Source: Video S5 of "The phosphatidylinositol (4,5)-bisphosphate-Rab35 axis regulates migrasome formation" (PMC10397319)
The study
The authors use cultured NRK (rat kidney) cells to study migrasomes, vesicular organelles that form on retraction fibers, the thin membrane strands left at the trailing edge of migrating cells. They test what the lipid PI(4,5)P2 and the small GTPase Rab35 do in this process.

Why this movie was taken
It is part of the basic description of Rab35 in untreated live cells. The NRK cell expresses TSPAN4-GFP (green; a tetraspanin found on migrasomes and used to mark them) and mCherry-Rab35 (red); overlap appears yellow or orange. The colours are taken from the matching figure. One merged panel shows a field of retraction fibers, imaged by structured illumination microscopy (SIM), 1 frame every 5 min, 10 frames; the printed clock runs from 00:00 to 00:45, read as hours:minutes. The scale bar printed in the frames is 2 µm (the supplementary legend says 10 µm; use the printed one).

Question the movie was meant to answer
Where is Rab35 on retraction fibers, and does its distribution change over time in relation to TSPAN4 and to any migrasomes that form?

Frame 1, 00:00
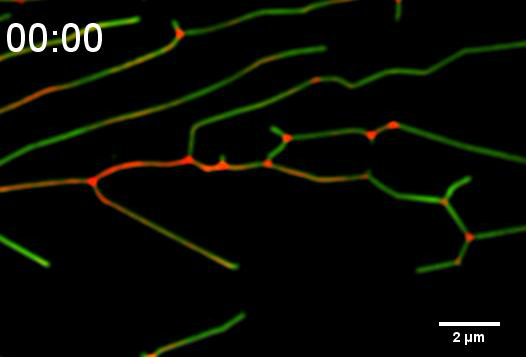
These retraction fibers are thin tubes of plasma membrane that an NRK cell left stuck to the substrate as it moved away; the cell body is out of view. In other work, migrasomes grow from such fibers as micron-scale vesicles, at branch points or along their length. Tetraspanins such as TSPAN4 gather there with cholesterol into stiff membrane domains that help the swelling grow and hold its shape. Rab35 is a lipid-anchored GTPase that switches between GTP and GDP states, and its basic tail can bind negatively charged lipids such as PI(4,5)P2. The movie asks whether Rab35 marks particular sites on the fibers, and whether TSPAN4 and swellings follow there.

At this point the network has fibers but no obvious migrasomes: no rounded, TSPAN4-rich vesicle stands out. TSPAN4 runs along nearly all the fibers, including free tips, without strong foci. Rab35 is already uneven, concentrating at most branch points and some bends, and along one stretch between two junctions, while other fibers carry little. Because TSPAN4 is not similarly enriched at these spots, extra membrane at the junctions alone probably does not explain them. They may be future migrasome sites, but one frame cannot show that.

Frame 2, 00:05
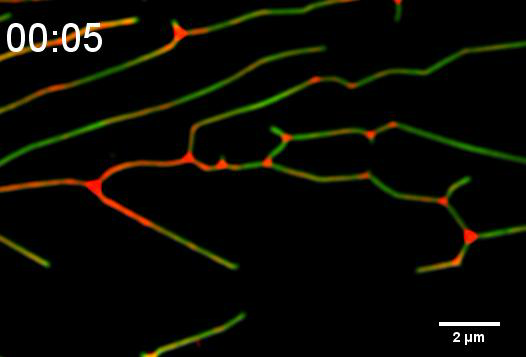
Rab35 rises across most of the network, and at several junctions it already marked the membrane is beginning to widen. On fibers away from the junctions its mean signal nearly doubles in five minutes while TSPAN4 hardly changes, and it appears on fibers that carried almost none, such as the free-ended one at the lower left. A rise shared by unconnected fibers could be Rab35 binding membrane everywhere or a change in recorded mCherry signal, so it says little about any one site.

The change at junctions is more selective. The Rab35-rich patch grows from a small node into a broad triangle at the large left-hand fork, at the junction near the lower right branches (from about 0.3 to 0.5 µm) and at the upper fork. The upper central and middle right junctions stay level, and one bend on the middle right fiber loses half its Rab35, so a general brightening cannot explain it all.

TSPAN4 does not concentrate at the enlarged nodes. Simple inflow of fiber membrane should have brought TSPAN4 too, so Rab35 is probably being captured locally, perhaps by PI(4,5)P2. The triangles suggest membrane spreading between the arms, though a brighter signal can also look wider. None is yet a rounded migrasome.

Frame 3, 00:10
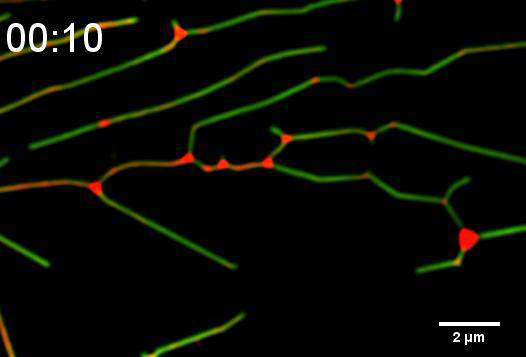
Rab35 is now being sorted into fewer sites, and one of them is swelling. The lower right junction has grown into a rounded-triangular body about 0.7 µm across and its Rab35 has more than doubled, while the two small junctions beside it and the adjoining fibers lose most of theirs. The growing site may be drawing on these neighbors, but Rab35 falls by about half on fibers across the whole field, including ones not joined to it, so local drainage is not shown. The gain along the left fork's descending arm is reversed with the rest, while the fork itself stays Rab35-rich. The central run goes the other way, gaining Rab35 on the fiber just before its last junction and in that junction too.

TSPAN4 shows no matching enrichment in the swelling, so Rab35 enrichment and widening precede any visible TSPAN4 recruitment here.

An upper left fiber has broken, leaving a gap, and a compact Rab35 focus has appeared along its unbranched shaft. A junction is therefore not required for Rab35 to cluster; whether the break triggered it is unclear.

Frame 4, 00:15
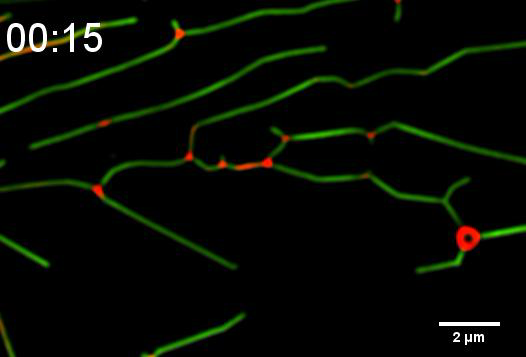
The lower right junction has become a migrasome-like vesicle, the first in this field: its Rab35 signal now forms a closed ring about 0.8 µm across around a dark center, with fibers still attached. Rab35 therefore lies on the limiting membrane rather than filling the lumen, as expected for a lipid-anchored GTPase. TSPAN4 is not enriched in the ring, so rounding, as well as early swelling, precedes any clear TSPAN4 recruitment. Instead TSPAN4 brightens by about a third on the fiber leaving the vesicle and on the middle right fiber.

Almost everywhere else Rab35 leaves the fibers, whether or not they join the vesicle, while TSPAN4 remains. The left and upper forks also shrink, so their earlier widening did not commit them to swelling, or was partly brightness. With the loss so general, the growing site cannot be assumed to drain these fibers; membrane release or a change in recorded mCherry signal fits at least as well. Rab35 persists at junctions and along the last stretch of the central run, which still suggests selective local binding.

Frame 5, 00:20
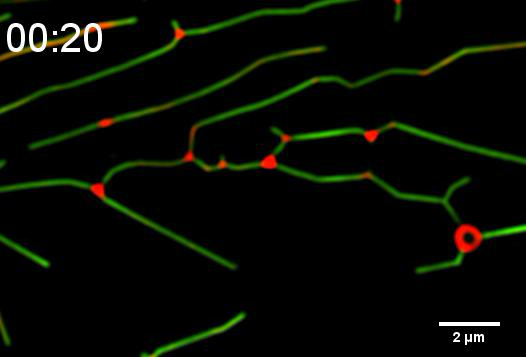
Rab35 along the central run appears to be collecting into one junction. The Rab35-rich stretch beside this junction has cleared, leaving TSPAN4 on an intact fiber, while the junction has widened into a solid triangle about 0.5 µm across and its Rab35 has doubled. Clearing next to growth fits lateral movement of Rab35 along the membrane, though release and recapture within five minutes would look the same. The junction on the middle right fiber also enlarges, without such a neighboring store.

The lower right vesicle grows slowly to about 0.9 µm, its lumen wider and Rab35 still on its rim. TSPAN4 remains unenriched there and at the widening junctions.

Rab35 also returns weakly to several fibers, including the curved fiber beyond the left fork and the far right fiber, and it strengthens at the left fork and at the upper left focus. These places are not all connected, so part of the rise is shared by the whole field. Bleaching alone therefore cannot explain the earlier retreat, but reversible membrane binding and a fluctuation in recorded signal fit equally well. The cleared stretch of the central run runs against the shared rise and is the better evidence for local gathering.

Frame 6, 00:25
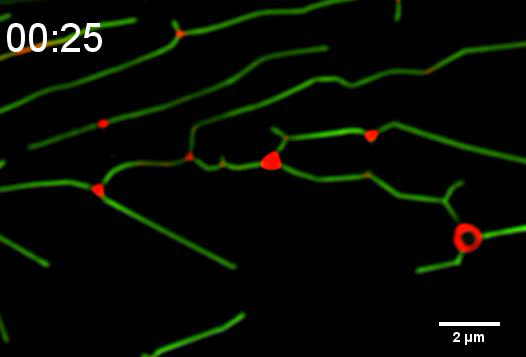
The central junction is now the main site of growth, gaining Rab35 while its neighbors lose it. Its solid triangular body has widened from about 0.5 to 0.7 µm and its edges have bulged outward. Meanwhile the small junctions on both sides, the next one toward the left fork, and that junction's ascending arm all lose Rab35 but keep TSPAN4. This could be competition for a shared pool, but Rab35 also fades from the upper fork and from fibers not visibly joined to the central site, so local drainage is not the whole explanation. The lower right site had a similar size and shape five minutes before its lumen showed, so the central one is probably at the same stage, though no lumen is resolved yet. TSPAN4 is still not enriched in either.

The lower right vesicle barely changes, so its fast expansion is over for now. The middle right junction also stalls.

The weak return of Rab35 noted on fibers at 00:20 has mostly reversed; it may have been reversible binding or a frame-to-frame intensity fluctuation. On the upper left shaft, the Rab35 focus has become compact and round as the fiber around it clears, which suggests local gathering without a branch point.

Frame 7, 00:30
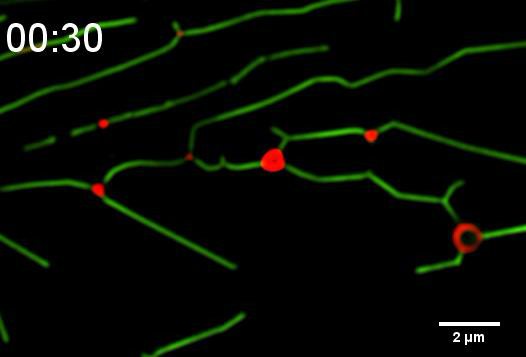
The central junction is rounding into a second migrasome-like vesicle, as predicted. Its body has lost most of its triangular outline and reached about 0.8 µm, and a faint dim spot at its center suggests a lumen starting to resolve. The lower right site already had a clear ring at this size, so the path is similar but not identical.

That first vesicle may be entering a later phase. It has lost about a third of its Rab35 with little change in outer size, so dilution by growth is an unlikely explanation. The loss is uneven: one side of the rim thins and dims most while the other stays bright. Rab35 is therefore probably leaving from part of the membrane, and bleaching explains little of it because the central body gains Rab35 in the same five minutes. A dimmer rim would also make the lumen look wider. TSPAN4 is at most faintly visible there, not clearly enriched.

Rab35 has cleared from the small bends and minor junctions and weakened at the upper fork, leaving a few strong sites. The upper left fiber has developed gaps, probably breaks, yet its Rab35 focus persists, so clustering does not need an intact fiber.

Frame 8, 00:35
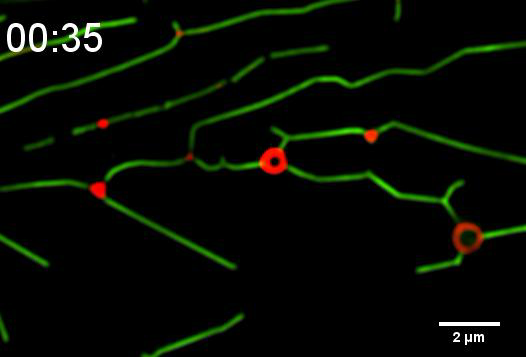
The central junction is now a second migrasome-like vesicle: its Rab35 forms a closed ring about 0.9 µm across around a small dark lumen about 0.3 µm wide, with fibers still attached. Two sites about 20 minutes apart have thus gone from Rab35-rich triangle to hollow sphere, so timing is probably set locally. The thick rim suggests that the lumen has only just opened, and TSPAN4 is again not visibly enriched.

The older lower right vesicle, about 1 µm across, is changing in composition. Its total Rab35 holds steady and evens out around the rim, so the loss that began five minutes ago has paused. TSPAN4 meanwhile becomes visible for the first time, in the rim and faintly across the lumen, probably from membrane above or below focus. Losing Rab35 would not unmask this signal, because the lumen already lacked Rab35 and the rim has lost little more, so TSPAN4 is probably arriving. It remains several times dimmer than on the attached exit fiber. The middle right junction also gains TSPAN4 without losing Rab35 or swelling.

The left fork brightens and widens again to about 0.55 µm. The upper left fiber stays fragmented, yet keeps its Rab35 focus.

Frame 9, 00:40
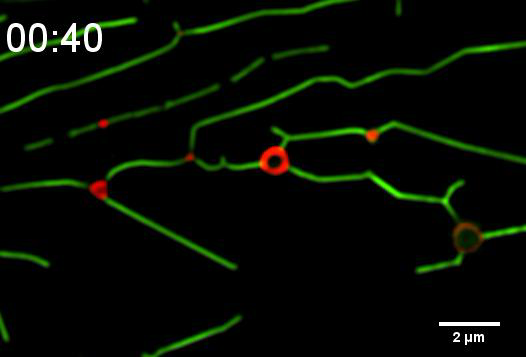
The first vesicle is losing Rab35 while keeping its shape. At the lower right, nearly two thirds of the remaining Rab35 goes in five minutes, yet the vesicle remains closed and about 1 µm across, so strong Rab35 enrichment is not needed to hold it open, at least over this interval. The central vesicle keeps most of its Rab35 in the same field, so bleaching alone cannot explain the loss; Rab35 is probably detaching locally. TSPAN4 barely changes there, although the vesicle looks more TSPAN4-rich because Rab35 no longer dominates it. Rab35 loss and TSPAN4 gain are therefore not a matched exchange: TSPAN4 rose while Rab35 was steady, and now Rab35 falls while TSPAN4 is steady.

The central vesicle is still maturing: its lumen widens from about 0.3 to 0.45 µm with little outer growth. The left fork, about 0.6 µm across, now has a dim center, perhaps a third lumen opening while the body is still triangular. This site is smaller than the others were, so size alone probably does not set when hollowing starts.

The middle right junction gains a little more TSPAN4 and loses about a third of its Rab35 without swelling, so Rab35 loss does not require a mature vesicle. The upper fork is nearly cleared.

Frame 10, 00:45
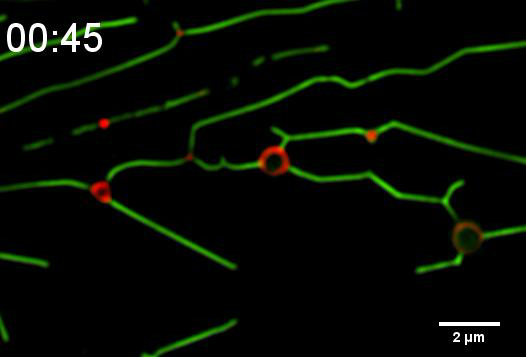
The left fork is now hollowing into a third migrasome-like vesicle, while the central one begins to lose Rab35 as the lower right one did. At the fork, Rab35 outlines a small dark lumen in a body now about 0.65 µm across and still partly angular, which supports the earlier reading that its dim center was an opening lumen.

The central vesicle loses over a third of its Rab35 as its lumen widens to about 0.55 µm with little outer growth. As at the first vesicle, the loss is uneven, with the rim fading most on one side, about 10 minutes after the lumen opened. The fork's Rab35 holds level at the same time, so this is a local change rather than bleaching. TSPAN4 over the central lumen is no clearer than five minutes ago, so no TSPAN4 arrival accompanies the loss here. The first vesicle holds steady at about 1 µm, so it appears to have stabilized with little Rab35, its TSPAN4 still weaker than on the attached fibers.

The upper left fiber breaks down further, yet its compact Rab35 focus has not swelled. Over this movie, then, Rab35 marks sites before they swell and before TSPAN4 is evident in them, but clustering alone does not guarantee a vesicle; whether Rab35 is required cannot be judged from localization.

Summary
Retraction fibers are plasma membrane tubes left behind by a migrating cell, and their junctions can swell into migrasomes. At 00:00 TSPAN4 lines almost all fibers, while Rab35 is concentrated at most junctions, some bends and the central run. Rab35 rises on most fibers at 00:05, then nearly disappears from them by 00:15, joined and unjoined alike, while TSPAN4 remains. Against this shared change it builds up at selected junctions, which suggests local binding, perhaps to PI(4,5)P2; the clearing beside the central junction at 00:20 is the best sign of movement from neighboring membrane.

Three Rab35-rich junctions then go from triangular bodies to hollow, migrasome-like vesicles with fibers still attached: the lower right by 00:15, the central one by 00:35, and the left fork from about 00:40, still angular at 00:45. The first stabilizes near 1 µm. Its Rab35 falls in two steps, by about a third at 00:30 and by nearly two thirds of the rest at 00:40; TSPAN4 becomes faintly visible between them, at 00:35, then hardly changes. The central vesicle starts losing Rab35 by 00:45, without a clear TSPAN4 gain. Other Rab35 sites stall or fade, so staggered local events, rather than one field-wide signal, probably set when each vesicle forms.

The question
The movie answers this partly. It clearly shows where Rab35 is: at junctions and along some fibers at 00:00, in fewer, widening junctions at 00:10 and 00:25, and on vesicle rims at 00:25 to 00:45. Rab35 enrichment precedes swelling at three sites, and no TSPAN4 enrichment precedes rounding. TSPAN4 arrives late and weakly, at one vesicle only: its signal there stays several times below that on the attached exit fiber, and only a merged panel is shown. Initial swellings poor in TSPAN4, with later recruitment, are known in NRK cells (PMC9950420), but clear enrichment is not reached here. Several Rab35 sites never swell, so enrichment does not guarantee a vesicle. Localization in one field cannot show whether Rab35 is required.

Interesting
First, TSPAN4 is weaker in early Rab35-rich bodies than on adjoining fibers, and over the movie it brightens about 1.5 to 2-fold on several fibers of the vesicle-bearing network while most separate fibers change less or fade. The growing membrane may exclude it, or TSPAN4 may enter slowly; in pulled membrane tubes, constricted regions are TSPAN4-rich relative to swellings (PMC9950420). I am moderately confident, because image compression could hide weak signal under bright Rab35; separate channels, a neutral membrane dye and swapped fluorophores would test this.

Second, Rab35 leaves a vesicle that keeps its size, starting on one side. A later review describes PI(4,5)P2 recruiting Rab35, which binds integrin α5 and helps anchor the site (PMC12408842). The lipid may be consumed, or GTP hydrolysis may release Rab35. In the study's PI(4,5)P2-sensor movie, one vesicle likewise loses the sensor while its TSPAN4 ring persists and other sites stay bright, which favors loss of the lipid, though in another cell. I am fairly confident of the loss, since other sites stay bright at the same time, but not of its cause. The sensor and Rab35 imaged together, GTP-locked Rab35 and photobleaching recovery would help.

Third, the Rab35 focus on the upper left fiber persists for at least 35 minutes without swelling while that fiber fragments. Swelling may need a connected membrane supply, tension or a junction. This is speculative, from one site; laser-cutting fibers beside Rab35-rich junctions before they swell would test it.

